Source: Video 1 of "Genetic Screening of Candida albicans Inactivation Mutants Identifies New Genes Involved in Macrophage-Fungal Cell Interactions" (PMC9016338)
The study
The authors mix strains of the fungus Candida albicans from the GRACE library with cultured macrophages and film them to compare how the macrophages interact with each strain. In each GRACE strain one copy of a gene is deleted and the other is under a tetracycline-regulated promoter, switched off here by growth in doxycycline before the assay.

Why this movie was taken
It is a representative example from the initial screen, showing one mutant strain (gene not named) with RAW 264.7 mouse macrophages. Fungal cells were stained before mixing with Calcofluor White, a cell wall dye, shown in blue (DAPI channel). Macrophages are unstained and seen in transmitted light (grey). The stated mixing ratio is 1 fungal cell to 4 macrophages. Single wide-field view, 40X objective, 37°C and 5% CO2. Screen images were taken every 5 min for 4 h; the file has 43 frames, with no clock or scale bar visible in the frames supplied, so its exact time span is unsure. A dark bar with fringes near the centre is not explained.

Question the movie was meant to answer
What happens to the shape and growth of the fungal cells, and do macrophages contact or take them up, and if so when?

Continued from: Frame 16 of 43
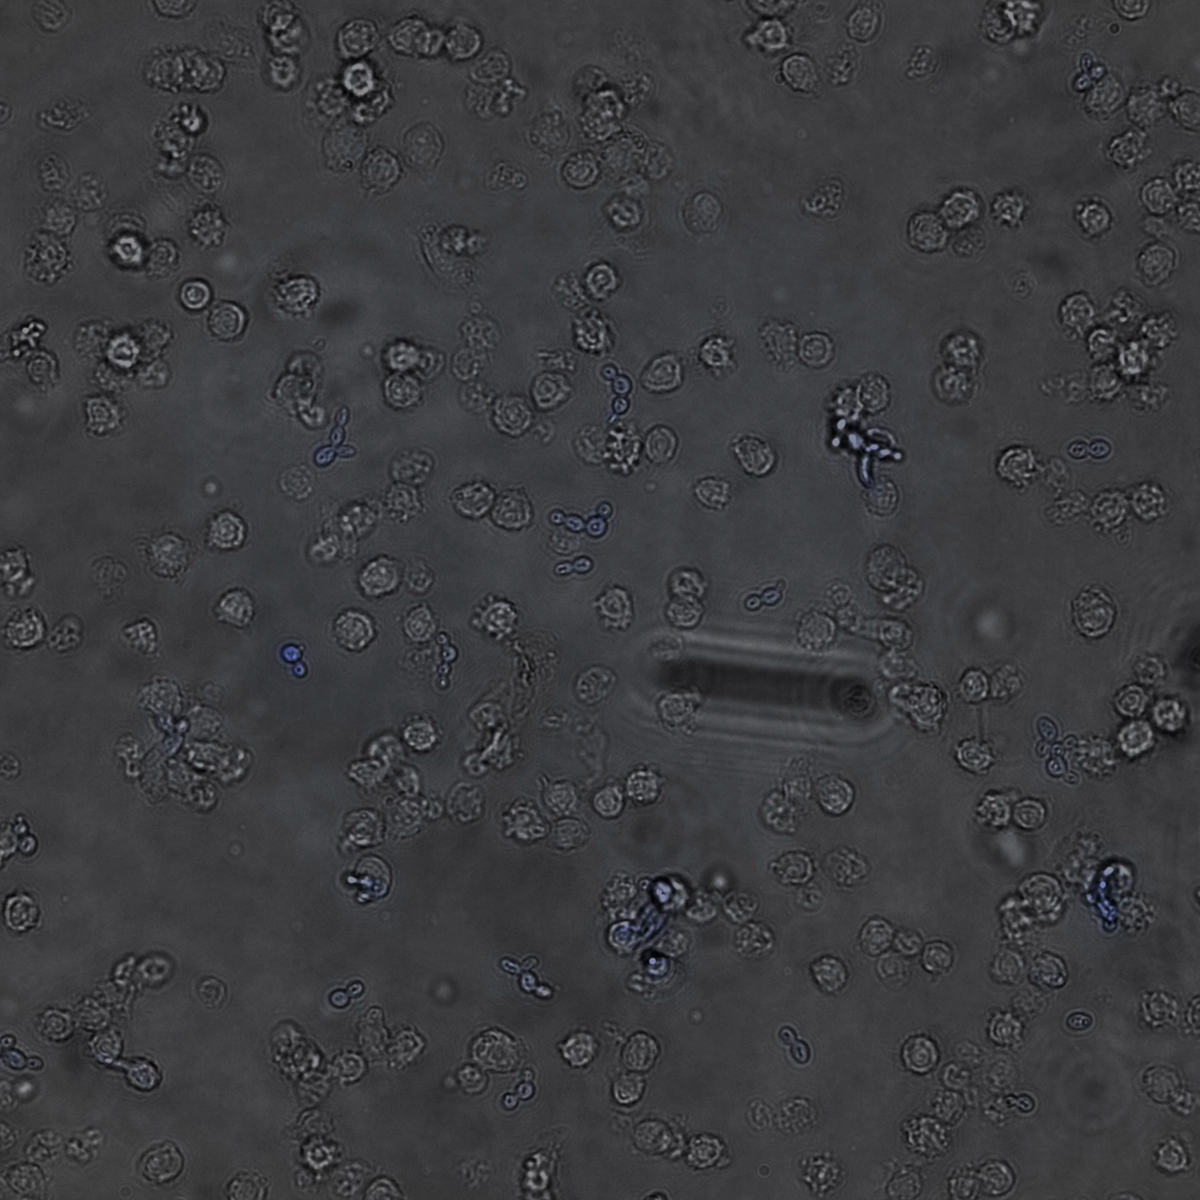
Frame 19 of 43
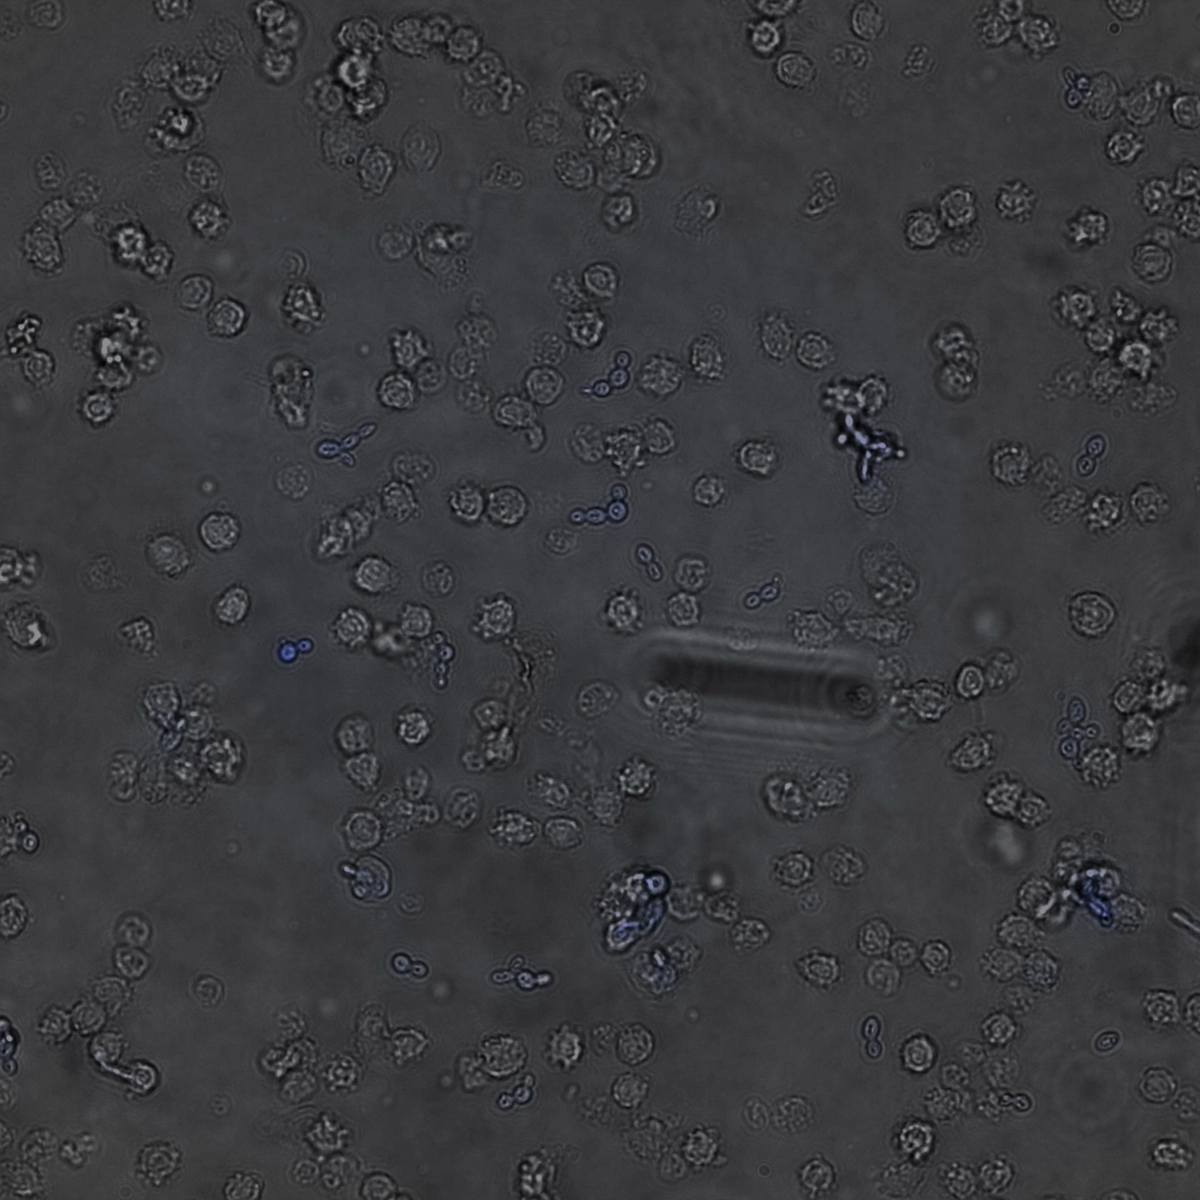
The macrophages are consolidating their hold on the largest fungal groups, while free *Candida* still shows no obvious filamentation. At lower centre, macrophage material now forms a compact, elongated mass around much of the stained chain, as expected if actin-driven membrane is wrapping it and pulling neighbouring cells together. A round fungal cell remains distinct at the upper end, so full enclosure is unproven. The chain's lowest part stays separate inside or over its own macrophage, with a clear gap between them, which strengthens the case that the chain broke. At far right, the stained crescent has packed more tightly among macrophages, which fits continued pulling or several phagocytes competing for the same chain.

Left of the lower-centre chain, most of the branched cluster lies within its macrophage's outline but one arm projects from the side, perhaps because joined, branched cells are hard to enclose. Near the lower-left corner, the fungal link between two macrophages is more exposed as they sit farther apart.

The three-cell group above centre has swung off its macrophage, showing that some contacts remain weak. The tether right of the bar still joins its two macrophages, so that link outlasts most early contacts.

Free groups drift and rotate with similar cell numbers and budding outlines, which keeps poor filamentation plausible.

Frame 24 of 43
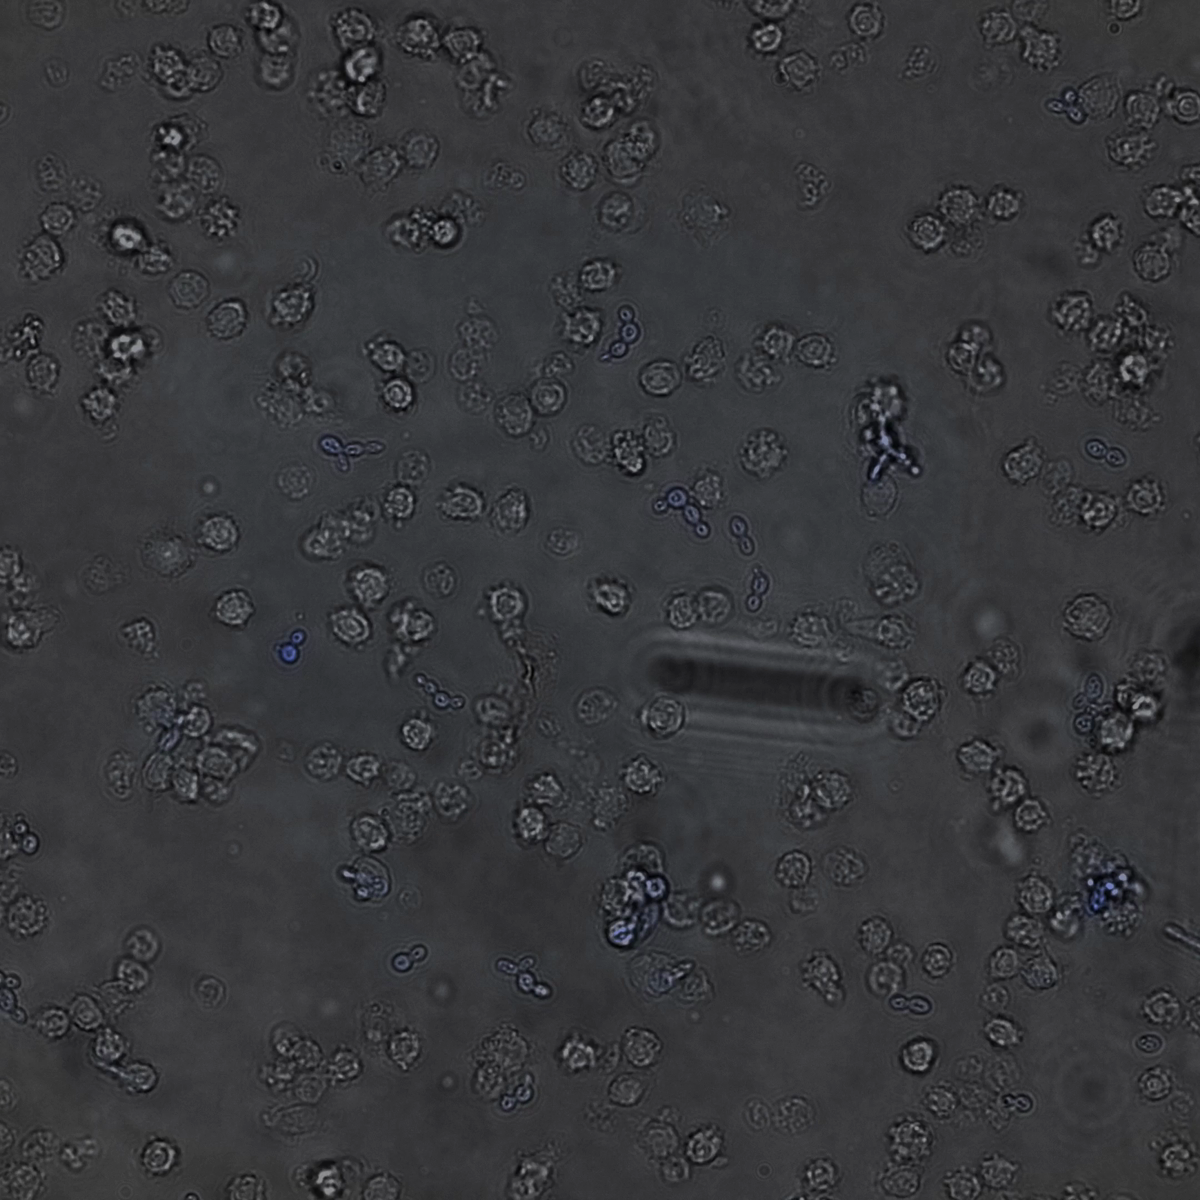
The macrophages keep reworking the largest captured groups, while free *Candida* seems arrested in growth, not merely in filamentation. At far right, the packed fungal chain now appears as a knot of smaller stained parts among macrophages, which suggests tighter folding or separation of its cells under pulling; tilting through focus could look similar. Macrophages also stay packed around the branched mid-left cluster, leaving part of it in view. The lower-centre mass still leaves its round upper cell distinct, while the broken-off lower piece now reaches from one macrophage toward a second. The macrophage left of the chain still cannot cover one projecting arm.

At right, bright macrophages shift against the free-standing branched group, which touched another macrophage earlier, again without visible uptake.

Several unattached groups drift and turn with the same cell numbers, and the isolated two- and four-cell groups keep their starting length. At 5 min per frame, this is nearly 2 h. In the study's companion movies, wild-type yeast and a Calcofluor-stained wild-type-like mutant both bear germ tubes well before this frame number, so the dye alone is unlikely to explain the arrest. The mutant may therefore grow poorly overall, although poor viability or the doxycycline growth conditions cannot be excluded.

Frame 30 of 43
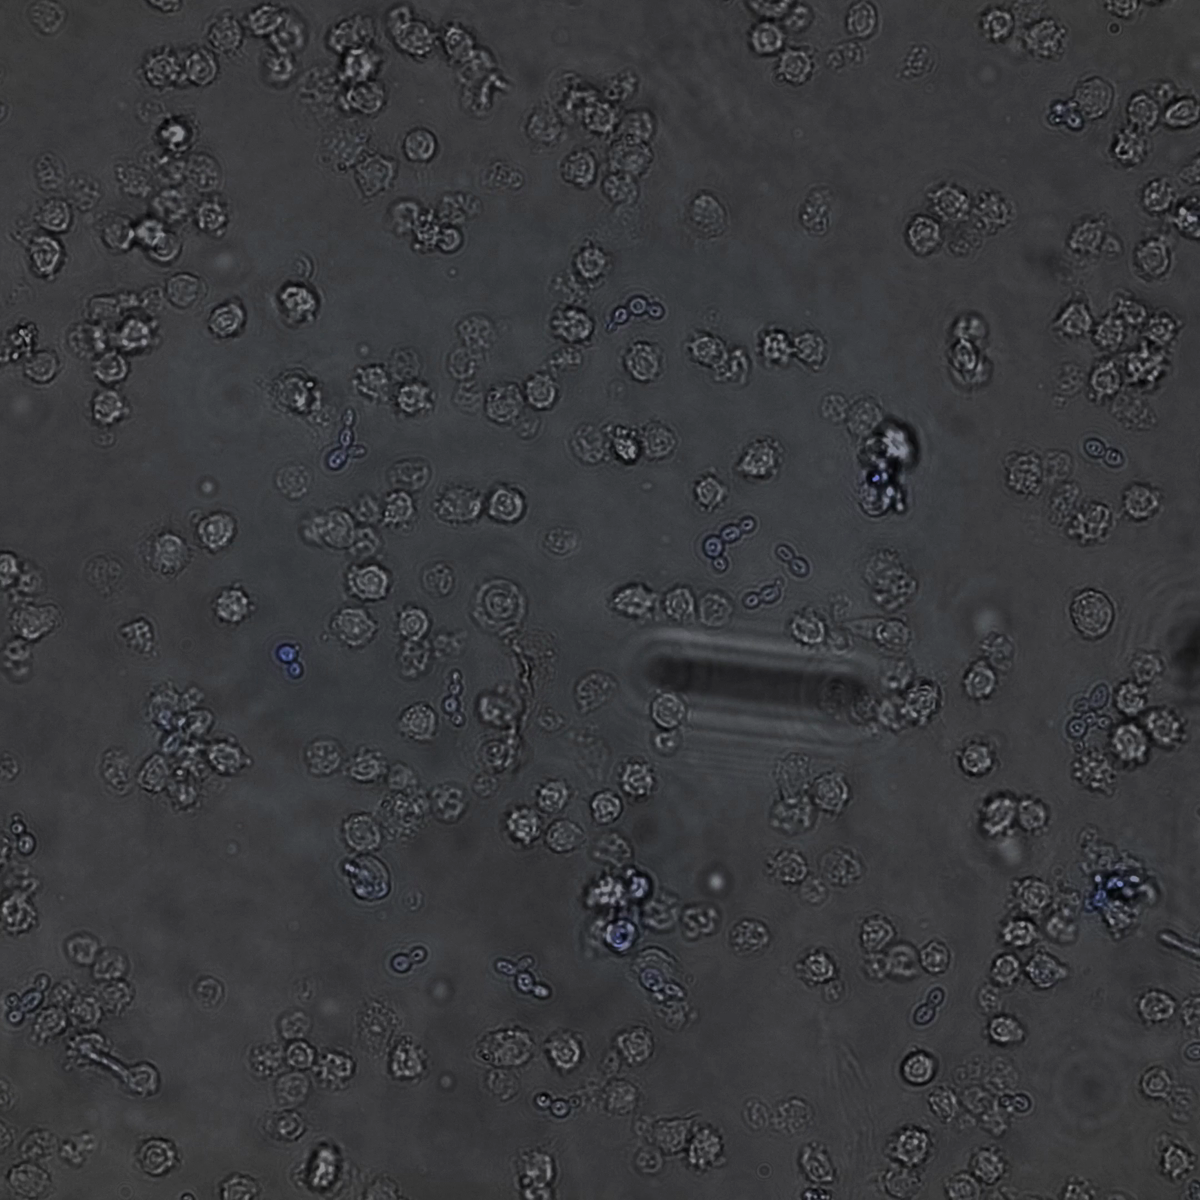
The macrophages are folding the large branched *Candida* cluster above the bar's right side. Its two free arms first swing together, then the whole group shortens into a compact knot between a bright macrophage above and a paler one below. Actin-driven pulling from both ends would do this; tilting could contribute, and closed phagosomes remain unproven.

The macrophage left of the lower-centre chain is now a larger oval with most of its stained cells lying lengthwise inside its outline, but the tip of one arm still sticks out. At lower centre, the captured mass has loosened around a round fungal cell, perhaps because its macrophages are rearranging.

Near the lower-left corner, the two macrophages that share the *Candida* chain have moved apart toward its ends, exposing a straighter, longer stretch between them. The whole stained chain is no longer than at the start, so the longer link reflects macrophages shifting along old fungus rather than hyphal growth. In other work, macrophages that cannot internalise a long filament form unsealed tubular phagosomes around part of it (PMC5897098).

Free fungi still rotate with unchanged cell numbers, and the rosette of macrophages around the mid-left cluster holds, so phagocytes rather than fungal growth drive most change.

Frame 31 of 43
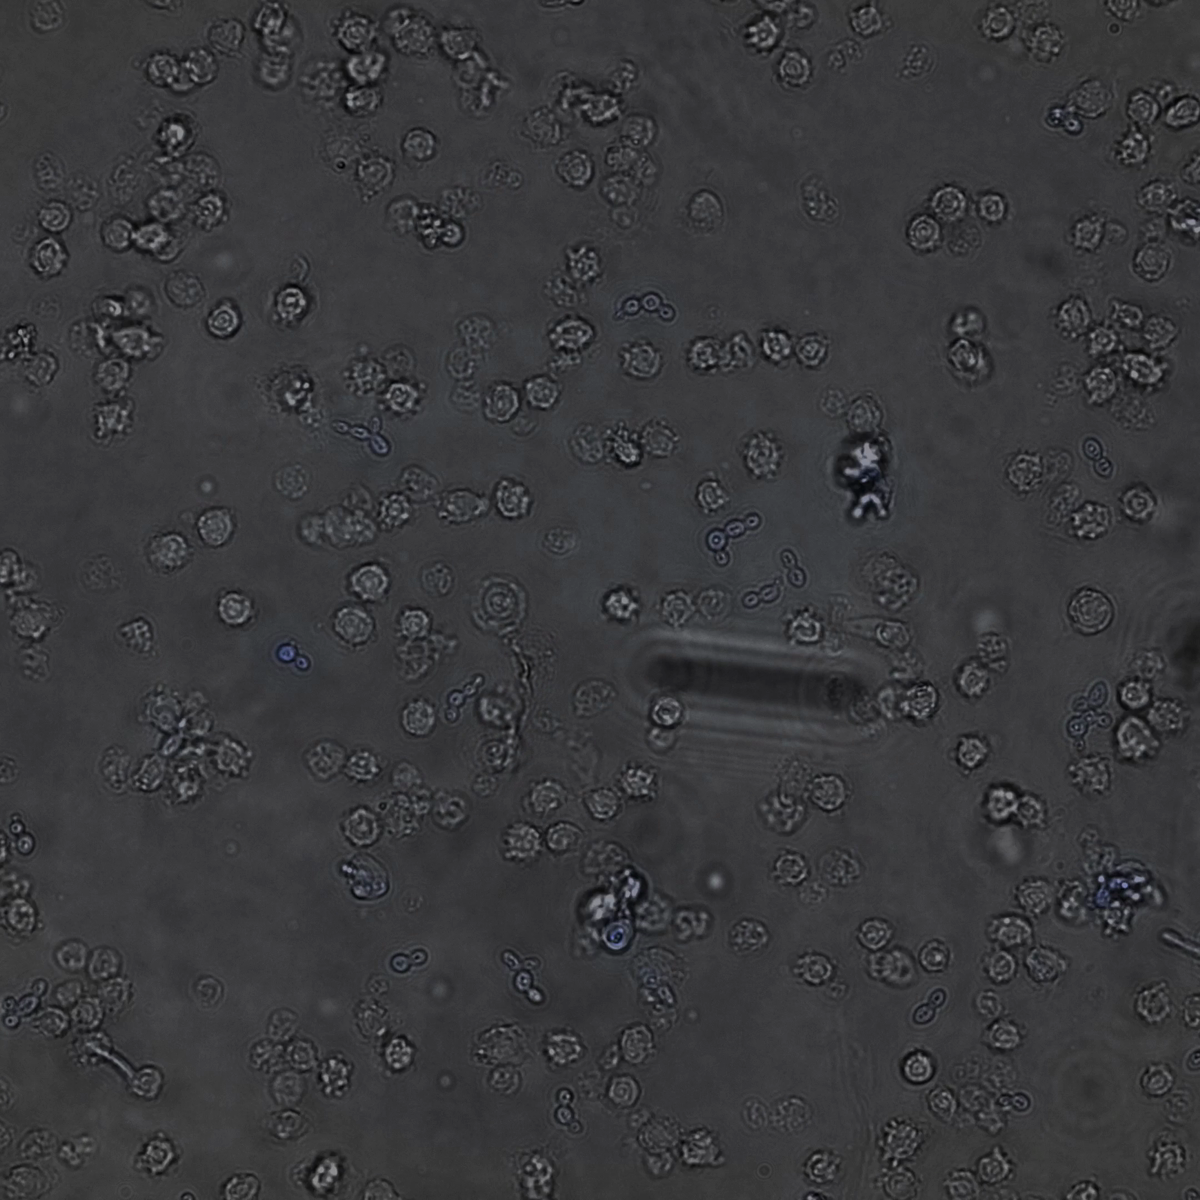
The macrophage above the bar's right side keeps hold of the folded *Candida* cluster, but the fungus is less enclosed than it seemed. Its lower end now shows as a bright, forked body projecting from the mass, which fits fungal arms tilted out of focus. The paler lower macrophage is only a faint outline beside these arms; it probably still touches them, but I cannot tell how firmly it grips. The quick opening of the knot means that tilting explains much of the earlier shortening.

Other captures hold: most stained cells stay lengthwise within the oval macrophage left of the lower-centre chain, with one tip outside, and the far-right knot stays packed among its macrophages. Near the lower-left corner, the two macrophages keep hold of the ends of their shared, Calcofluor-stained chain.

Free groups swivel, including the three-cell group left of centre, without clear new buds or hyphae. The branched group at right still touches macrophages without uptake, so contact alone does not ensure engulfment.

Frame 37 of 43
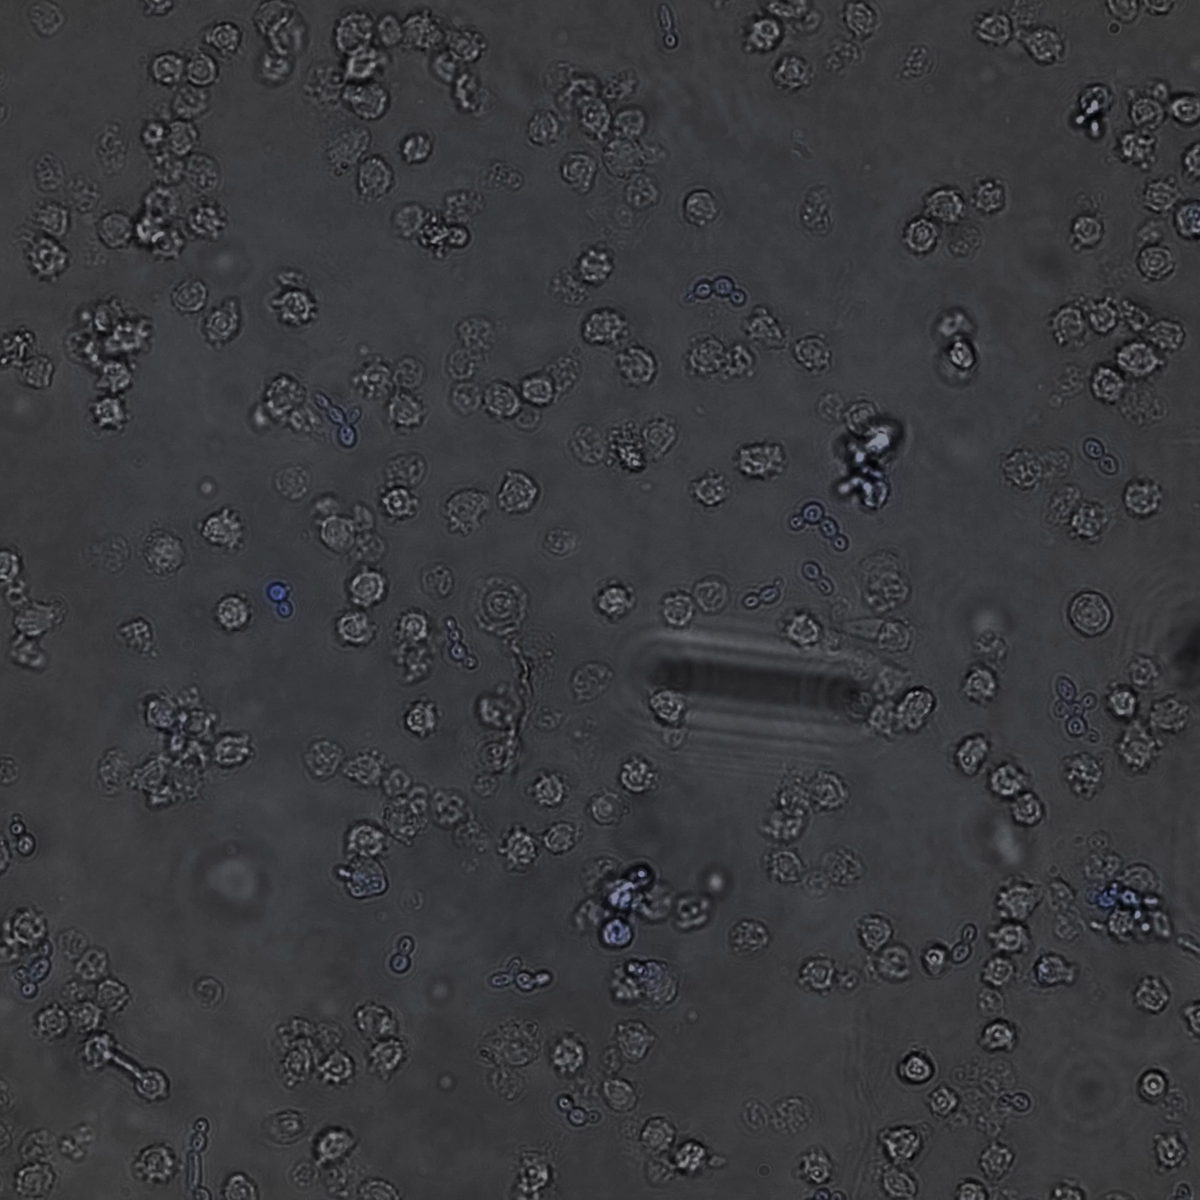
Several macrophages hold the large *Candida* cluster above the bar's right side without enclosing it. The fungus opens into several branching arms, then bunches again by this frame. A paler macrophage stays against the end of one arm while others sit at the top and flank, so it is gripped at more than one point. Such reversible folding fits a stiff, joined cluster that tilts between its holders.

A smaller group fares differently. At upper right, a branched cluster that has clung to one macrophage for many frames now lies partly over or inside that cell, which has rounded up against it. This looks like slow engulfment, though overlap remains possible, and some cells still project.

Elsewhere, capture is uneven. The mid-left cluster is less exposed among its macrophages, and the far-right knot stays among its phagocytes. Left of the lower-centre chain, the macrophage has become angular and a fungal tip still projects, so its uptake is partial.

The two free groups above the bar come end to end, then part again. Elongated chains now at the top and lower-left edges have come in from outside the field, the latter sliding in tip first; they show that elongated forms exist, not that hyphae are growing here. At about 3 h, if frames are 5 min apart, tracked free fungi show no growth.

